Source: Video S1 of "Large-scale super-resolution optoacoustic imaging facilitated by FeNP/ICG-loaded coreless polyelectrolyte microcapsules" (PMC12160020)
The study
The authors make hollow polymer microcapsules, about 4 µm wide, loaded with the near-infrared dye indocyanine green and iron oxide nanoparticles, inject them into the blood of anaesthetised mice, and test them as contrast particles for optoacoustic (laser-in, ultrasound-out) imaging of blood vessels.

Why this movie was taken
It shows the image sequence after microcapsule injection. The text cites it with the brain experiment (16-week-old male athymic nude mouse, right hemisphere, 100 µL of 10⁸ particles/mL into the tail vein in 20 µL increments over 5 min); the caption names no organ, so this is likely but not certain. Three panels, labelled XY, XZ and YZ, show projections of the same 3D volume. Brightness (presumably dark purple to white) reports optoacoustic signal, from absorption by blood haemoglobin and microcapsules; there is no separate colour for each. Excitation was 800 nm. Data were acquired at 100 Hz with 40 µm voxels; the movie's playback rate is not stated, and no clock or scale bar is visible. Whether background filtering was applied is unclear.

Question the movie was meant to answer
What does the optoacoustic signal look like over time after microcapsules are injected, and where does it change?

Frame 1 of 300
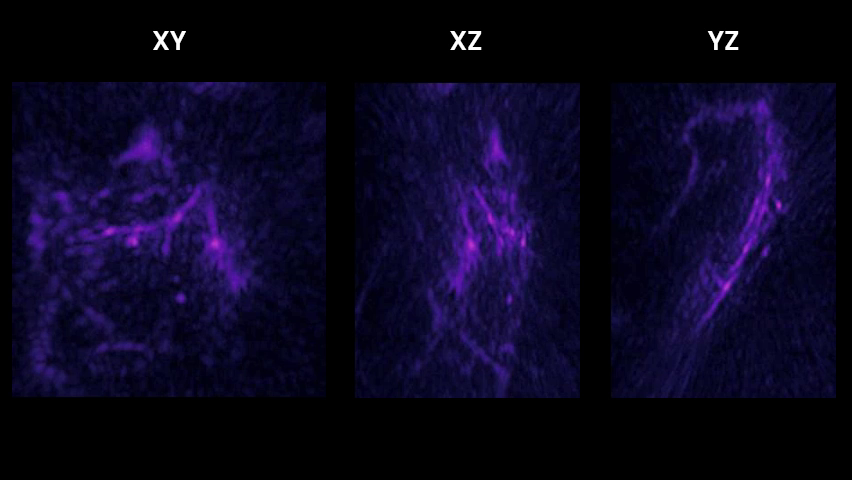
The system is a living mouse's blood circulation, probably in the right hemisphere of the brain. There, arteries on the cortical surface feed penetrating arterioles and capillaries, and venules return the blood to surface veins and the dural sinuses. Red cells provide the natural signal: haemoglobin absorbs the laser pulse, warms slightly, expands and emits ultrasound. At 800 nm, oxygenated and deoxygenated haemoglobin absorb about equally, so brightness says little about oxygenation. The microcapsules, slightly smaller than a mouse red cell, should travel with the blood, and their indocyanine green absorbs strongly here. A capsule or cluster could therefore stand out as a moving spot that traces flow, or a fixed one if it lodges in a narrow vessel.

At this moment the larger vessels are only faintly outlined. A branching vessel meets another at a sharp angle in XY, and the vessels follow a curved sheet in YZ, as expected if they lie over the cortex. Capillaries are far below the 40 µm voxel size. A few compact bright spots sit along these vessels, and one lies apart from them. They could be capsules already circulating, but vessels running along the viewing direction would look similar; only movement or flicker can separate these.

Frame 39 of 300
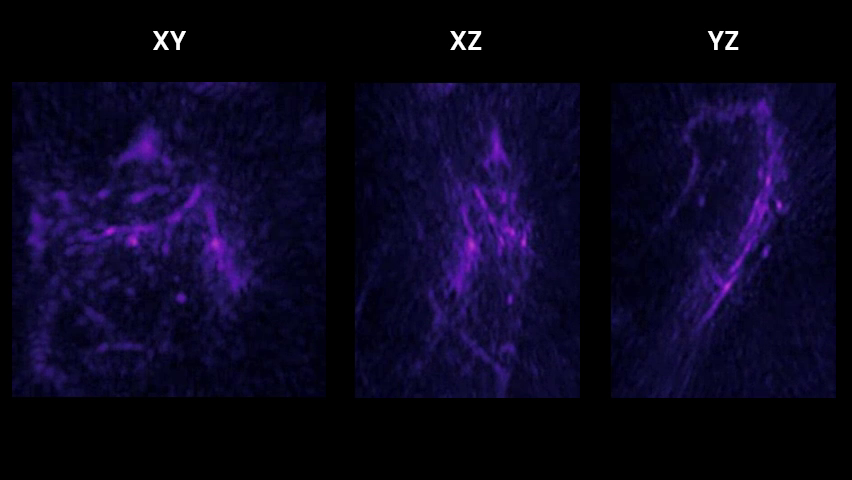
Blood keeps the larger vessels steadily outlined, and the first strongly absorbing particles now reach this vascular bed. For about 20 frames the vessels show only weak flickers. Then, at frame 22, a brighter point lights up in the neighbouring limb, steps toward its lower end through frame 25, and drifts on toward the isolated spot in smaller, dimming steps. A capsule or small cluster carried by the blood is the likely cause, since noise would not advance in order. It suggests flow down the limb, away from the sharp bend. Around frames 34–38 fainter points appear at the bend, along the branching vessel and just below it. Some also seem to step away from the bend, but they are too weak and close together to match securely.

The spot just below the branching vessel, the one in the limb and the isolated one all stay put. That argues against freely flowing capsules there; lodged capsules or vessels seen end-on remain possible. The vascular signal shows no general rise, so there is no sign of a dye bolus filling these vessels over this interval.

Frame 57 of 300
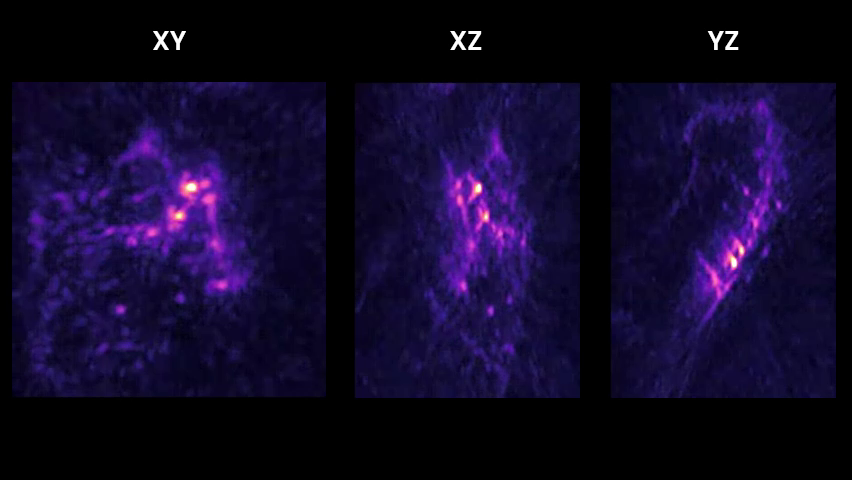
The blood now carries a burst of strongly absorbing particles into the branching vessel and the limb, most likely capsules or capsule clusters arriving as a group. At frame 57 several intense, separate points light up along the arm, from its sharp bend outward. All three views place the brightest in the curved vascular sheet.

Particles arriving just before this burst are sparse enough to follow. At frame 40 points light up at the bend, reach the middle of the limb at 41–42 and pass its lower end by 43–44. From frame 43 another point leaves the bend and moves outward along the inner arm through frame 46. Blood therefore appears to run away from the bend in both vessels, as in a dividing artery. A very bright point below the arm's far end moves a little inward, then nearly stops and dims, as if it entered slower or steeply directed flow. Such ordered motion makes noise an unlikely explanation. Uneven mixing in the blood or stepwise injection could make passage this patchy, whereas free dye should brighten the lumen more evenly.

The isolated spot and the one below the branching vessel remain in place. Fainter vessel outlines probably reflect interference from bright sources, not lost blood.

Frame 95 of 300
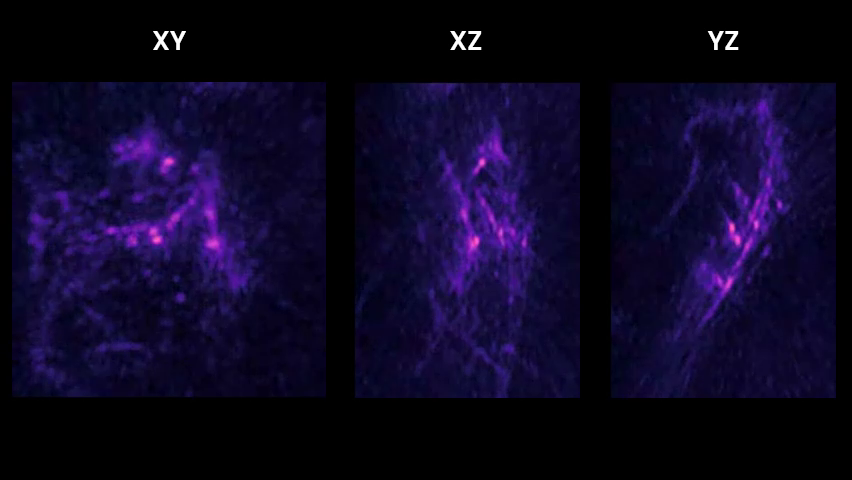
The circulation now carries the burst outward along the arm and out of view below it, and then delivers particles at their densest so far. The points seen near the bend at frame 57 move along the inner arm, merge at mid-arm by frame 59, and form the intense focus just below the arm at frame 60, where they slow and fade. Particles are probably capsules or small clusters, and the overlap explains the glare better than one very large particle.

Three routes from the bend then become apparent. One group runs down the limb. A second, around frames 65–69, crosses from the bend toward the tissue beneath the peaked vessel. Others follow the inner arm and turn down into tissue where no vessel was outlined, so they probably enter a branch too faint to see; a chain draws out there near frames 76–78, and a focus on the inner arm at frame 88 takes the same turn by 89–91. Blood thus appears to spread from the bend into several branches.

One transient point lay off the curved sheet, on its concave side, perhaps in a deeper vessel. Only fewer, dimmer points remain now, and the arm and side branch again form a continuous line, with no lasting rise in lumen signal. The isolated spot, the one below the arm and the one in the limb hold their positions.

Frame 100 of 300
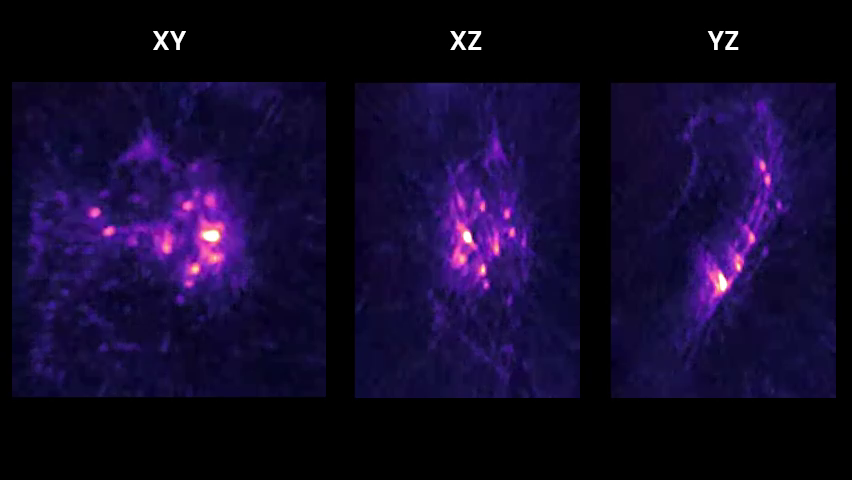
The blood again shows traceable flow diverging from the sharp bend. Two strongly absorbing particles, probably capsules or small clusters, light up together there. Over the next frames, one bright point steps outward along the arm and another steps down the neighbouring limb. A weaker point farther out on the arm moves the same way in small, fairly even steps. These matches repeat the earlier outward tracks and support blood splitting at the bend, as in an artery dividing, whereas veins would converge. Overlapping vessels or similar particles being swapped between frames could still mislead in single cases, less so when the pattern recurs.

A much larger group then appears abruptly, with an intense point on the limb and many others around it, some beyond the outlined vessels. In YZ these points lie mainly along the curved sheet, so the group probably fills several superficial branches at once. It is too crowded to extend the tracks with confidence. The isolated spot stays fixed while the others move, so it does not behave like a circulating particle.

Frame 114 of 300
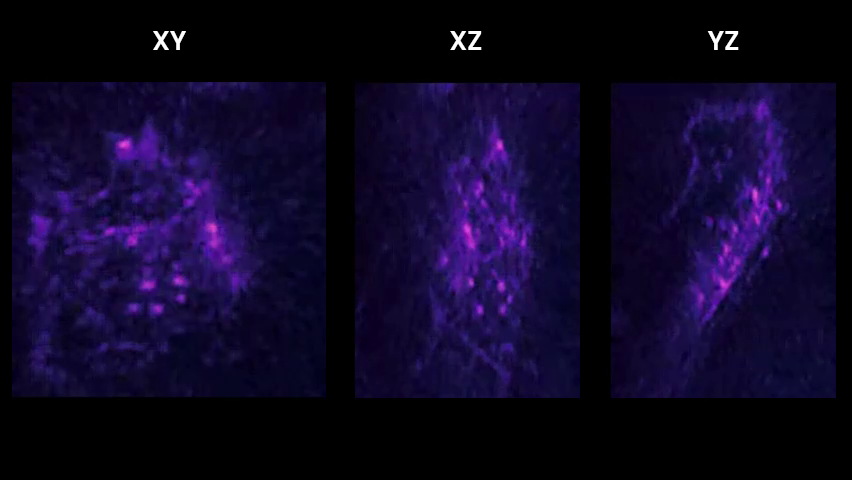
The circulation clears the dense group along two of the routes leading from the bend. Part of it leaves the inner arm below the side branch, sinks as a bright clump into tissue where no vessel was outlined, slows there by frames 103–105, draws out into a short streak and fades to a chain. Blood is probably carrying these particles, likely capsules or small clusters, down an unseen branch where flow is slower and they disperse. Other points pass down and beyond the limb.

A second group lights up the bend at frame 106, spreads along the inner arm and limb over the next frames, and gives a strong flash near the limb's far end at 109. Individual points are too crowded to identify, but the brightness again advances away from the bend, which supports divergence there.

Several transient points lie on the concave side of the vascular sheet in YZ, strengthening the idea that some particles travel in deeper vessels.

Now only weaker, scattered points remain, including a small cluster beyond the arm. Steady blood signal outlines the limb and outer arm as before, but the inner arm looks fainter than at the start. The isolated spot and the one below the arm persist. Most particles therefore seem to pass through without visibly lodging.

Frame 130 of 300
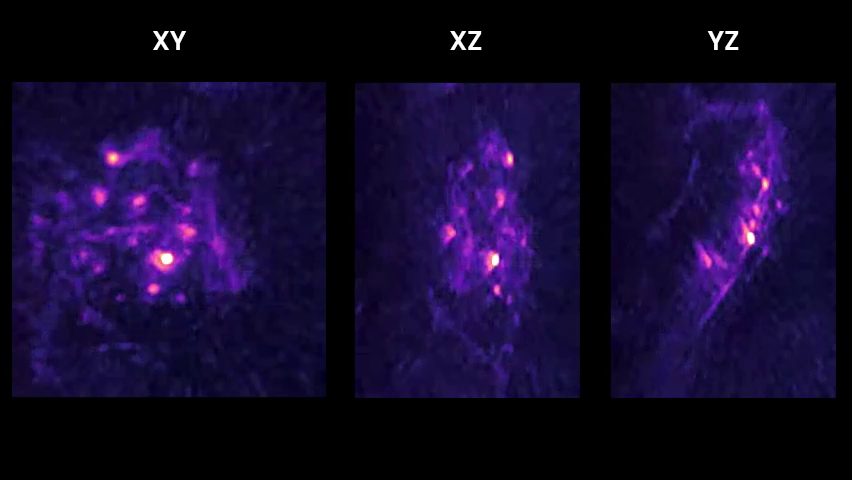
The circulation sends another uneven group of absorbing particles, probably capsules or small clusters, from the bend into its branches. An intense focus at the bend at frame 115 becomes, one frame later, a row of points leading from it beside the arm, and these continue toward the tissue beneath the peaked vessel, slowing by frames 118–120. Other points take the inner arm and turn down below it at frames 117–119. The bend lights up again only when a later group arrives, near 121–122. The order fits outward flow, with the row of points in a separate branch close to the arm.

A slower track appears near the end of this interval. A point beside the peaked vessel brightens and steps steadily toward the arm in both XY and XZ, as expected for a particle carried by blood. Elsewhere, a pair past the arm brightens, hardly moves, then dims, suggesting slower flow there or a vessel running obliquely.

The brightest signal now lies below the arm, probably several particles together in a superficial branch of the curved sheet. The earlier cluster there has largely dispersed, while the isolated spot and the one just below the arm remain fixed.

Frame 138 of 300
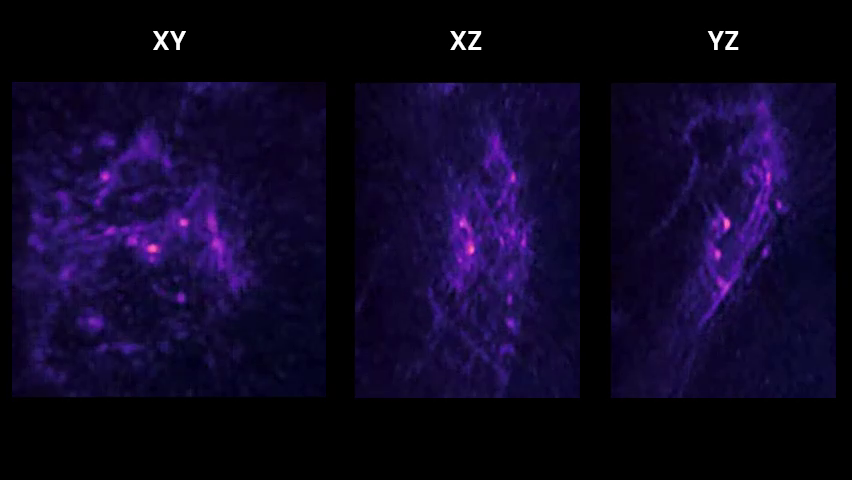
The circulation is clearing another uneven group of absorbing particles, and one of them gives an unusually long, slow track. The particle beyond the arm, probably a capsule or small cluster, keeps moving in small, even steps in both XY and XZ along the edge of the peaked vessel, dimming as it goes. This persistence argues against noise. Its slow advance fits a small vessel, although a steeply oblique path would also look slow.

Blood also carries a dense group from the bend, bright at frame 132, into the limb at 133. It breaks into separate points within a frame or so, and the lowest steps farther from the bend. Individual matches across such large jumps are insecure, but the direction agrees with earlier groups in the limb. Two later particles below the bend lie on the concave side of the sheet in YZ, again suggesting vessels at another depth.

The bright cluster below the arm splits and fades, so it did not lodge. Steady blood signal outlines the limb and outer arm again, but the inner arm stands out from its surroundings only about half as strongly as at the start. The isolated spot stays fixed.

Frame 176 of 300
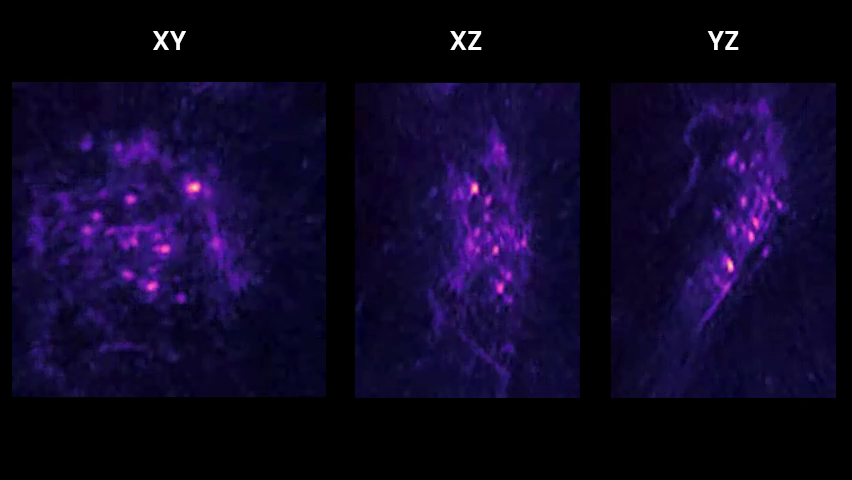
The circulation now carries a compact group of absorbing particles, probably capsules or small clusters, down the limb. All three views agree: the group lights up midway along the limb near frame 150, steps farther from the bend, then spreads and fades. This fits the earlier flow away from the bend there. Below the outer arm, several points creep or pause around frames 139–153, so particles move much more slowly in those branches, or along steep paths.

Blood in the inner arm then holds a bright streak at frame 163, as if many particles were travelling in file. By the next frame the streak has moved to mid-arm, and at 165–167 it turns down below the arm as a compact focus, slowing before it fades near frame 170. The streak therefore runs away from the bend. A separate group lights up the bend at frame 170 and takes a similar path outward and down, while part of it heads toward the tissue beneath the peaked vessel.

Scattered points now lie beyond and below the arm, most near the curved sheet, so particles probably occupy several small branches at once. The isolated spot and the one below the arm stay fixed.

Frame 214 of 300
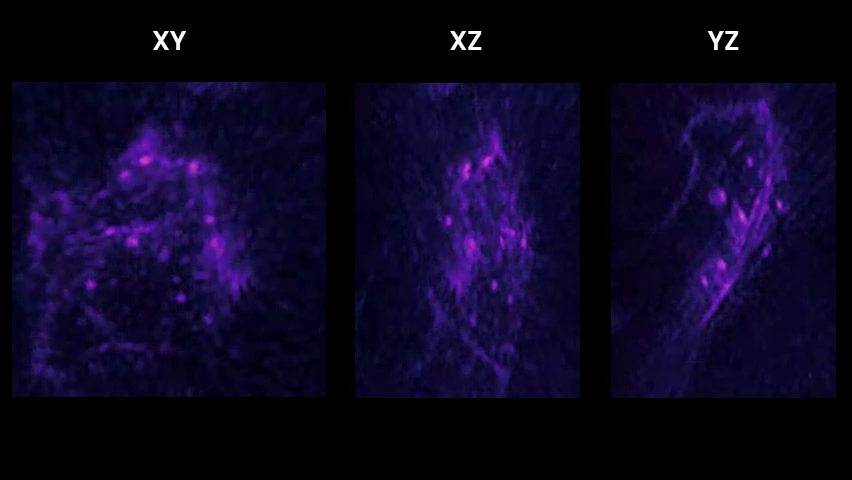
The circulation sends several further groups of absorbing particles, probably capsules or small clusters, through the branches from the bend, and then briefly clears. The first crosses from the bend into the tissue beside the arm at frames 178–180, where it lingers and disperses. The next shows two streams side by side. At frames 191–193 one focus runs from the bend along the inner arm and turns below it, while another comes down the limb; by 195–197 both have moved into the unoutlined tissue between arm and limb, slowing as they go. Blood is probably feeding that tissue from both vessels. Another group lights up the bend at frame 209 and runs down the limb by 210–212.

By frame 214 few particles remain, as expected for passage rather than widespread lodging. Blood outlines the limb and outer arm, along with a thin connection from the limb's top to the peaked vessel above the arm, where a few weaker particles sit. One lies on the concave side of the sheet in YZ and stays nearly in place, consistent with slow or oblique flow in a deeper vessel. The inner arm is now only faintly outlined, although particles still pass through it.

The isolated spot, the one below the arm and one partway down the limb remain fixed; end-on vessels or lodged capsules could explain them.

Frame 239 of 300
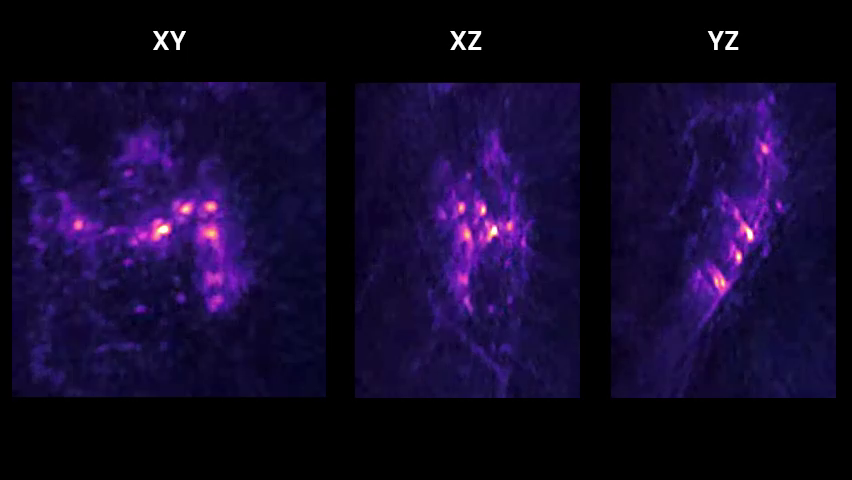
The circulation delivers further uneven groups of absorbing particles, probably capsules or small clusters, and the last spans the bend. The first fills the limb as a row of points, then moves to its lower end and clears, again fitting flow away from the bend there.

The inner arm now shows outward flow repeatedly. At frames 226–230 one focus leaves it and turns down below the arm. A second follows from frame 229 but keeps to the arm, reaching mid-arm by 231–233, where its steps shrink and it dims. A third leaves the bend near frame 232 and moves outward to mid-arm by 236. A bright point nearer the bend than the one before it therefore marks a later arrival, not a reversal.

Blood now carries a chain of particles through the inner arm, around the bend and down the limb, with another at the arm's outer end. The bend is probably the shared feeder for arm and limb, while the outer point may have a different source. The chain lies along the curved sheet in YZ, consistent with superficial vessels. The isolated spot persists, unlike the passing groups.

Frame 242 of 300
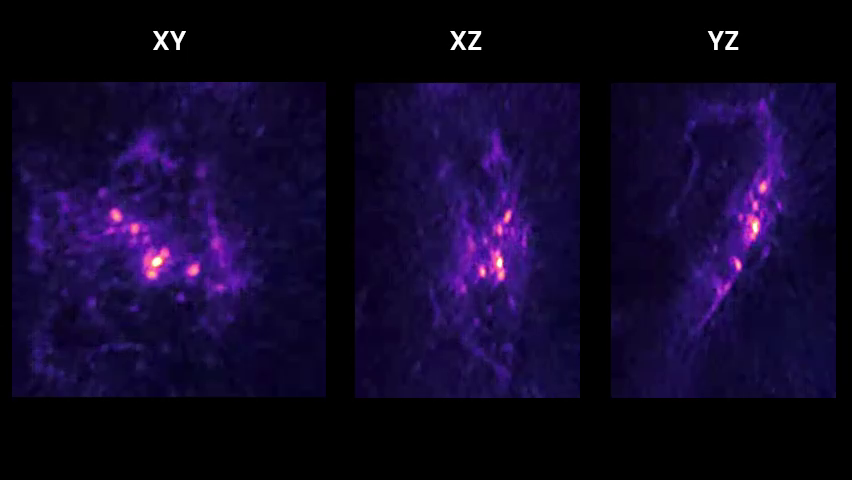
The circulation carries this group out of the arm and into tissue below it, and one particle shows that the arm's outer part flows the opposite way from its inner part. The outermost point on the arm, probably a capsule or small cluster, steps toward the bend in each frame. Its spacing is fairly even, and YZ shows matching steps along the curved sheet. Flow from the bend along the inner arm has recurred in earlier groups, so the two streams appear to approach each other, unless the outer track lies in a branch overlying the arm.

The focus on the inner arm flares, probably as neighbouring particles overlap, then splits into several points that shift below the arm. A second clump leaves the limb and moves in roughly the same direction. Blood is probably taking both down branches too faint to outline. Particles therefore seem to reach mid-arm from either side before draining away.

The limb is left mostly with its steady blood outline. A dim spot between arm and limb stays fixed throughout.

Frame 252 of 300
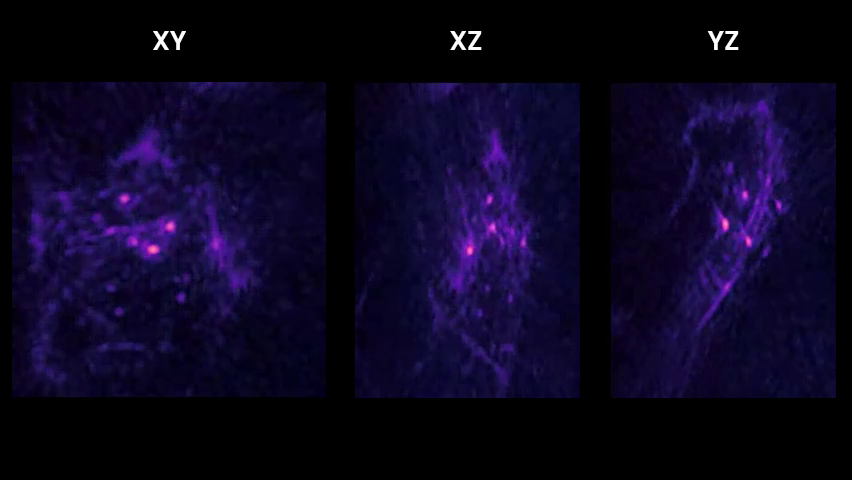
The circulation clears the clumps below the arm and brings in sparser particles, probably capsules or small clusters, whose paths are easier to follow. The larger clump shifts once, dims in place and is gone by about frame 247, so it passed or dispersed rather than lodged.

In the limb, two successive particles each step toward the lower end, strengthening the case for flow in that direction. Another appears at the limb's top and seems to cross toward the tissue beneath the peaked vessel, with matching depth steps until frame 250. A second repeats its first step, as expected if both follow one vessel.

The clearest new behaviour is near the arm. A bright particle creeps only slightly in XY from frame 249, while XZ and YZ show it moving steadily off the curved sheet onto its concave side. Blood is probably carrying it down a steep branch. If that side is brain tissue, a penetrating arteriole is plausible, and this path explains why some particles look nearly stationary in XY.

The isolated spot and the one below the arm remain fixed.

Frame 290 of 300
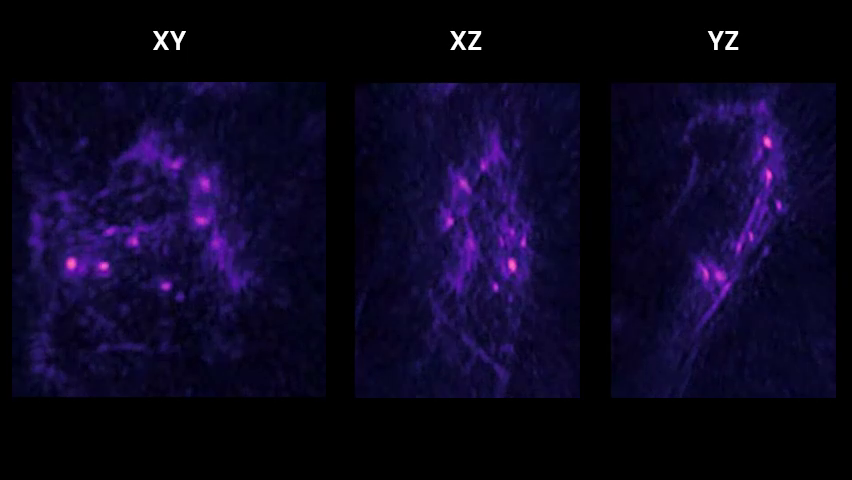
The circulation keeps delivering absorbing particles, probably capsules or small clusters, and this sparser interval shows their routes most clearly. An intense focus leaves the limb near frame 265 and moves into the tissue between limb and arm through frame 270, with steps that shrink as it dims. From frame 279 a particle runs from the bend along the inner arm, reaches mid-arm by 282, turns below the arm by 284, then slows almost to a standstill between arm and limb, where it is still visible now. Blood thus seems to pass from fast feeding vessels into slower branches, although a steepening path could also shorten the steps.

The arm's outer end brightens with a row of points around frames 271–274, compatible with inward entry, and another particle moves inward below the outer arm at frames 255–258. One of the two bright points there now occupies nearly the same 3D position as that particle did at frame 258, although the site went dark in between. Repeated passage through an unoutlined superficial branch explains this better than lodging or noise.

The steady outline of the inner arm has become faint, about a quarter of its early contrast, while the limb and outer arm have changed little. Particles still pass through the inner arm, so it is not blocked; less blood signal there or a change in image reconstruction remain possible.

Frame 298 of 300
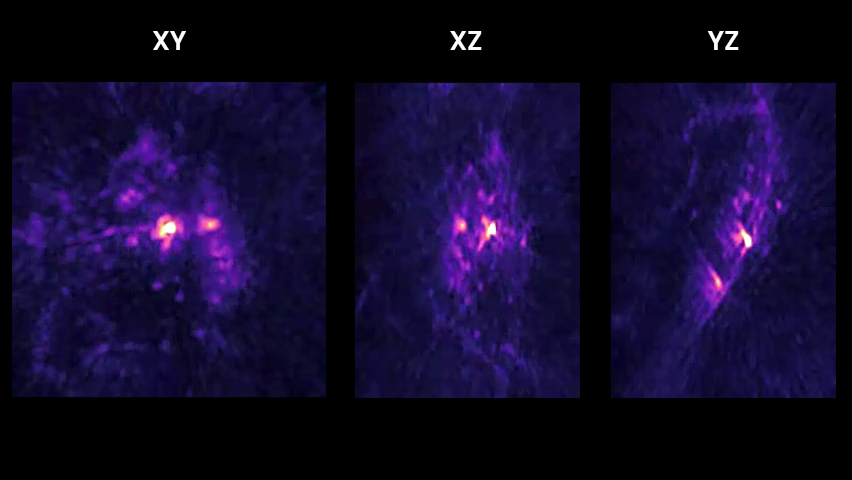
The circulation repeats a route seen earlier. A clump of absorbing particles, probably capsules, appears at the limb's top at frame 294, then moves to beneath the peaked vessel and beyond by frame 297, slowing and dimming there. Both depth views show matching steps along the curved sheet. This strengthens the case for a superficial branch carrying blood away from the limb's top.

Other particles move far more slowly. Between arm and limb, the particle that earlier left the inner arm still creeps toward the outer-arm side while a dimmer neighbour stays fixed, which argues against a shift of the whole image. Another drifts similarly past the limb. Both suggest slow flow in small vessels, though an oblique path could contribute.

The pair below the outer arm fades almost in place. New groups then fill the bend and limb, and a focus on the inner arm at frame 297 moves outward and brightens strongly by the next frame, perhaps as several particles overlap. Uneven delivery therefore continues to this point, without widespread lodging or lasting dye build-up, and the inner arm again carries particles away from the bend.

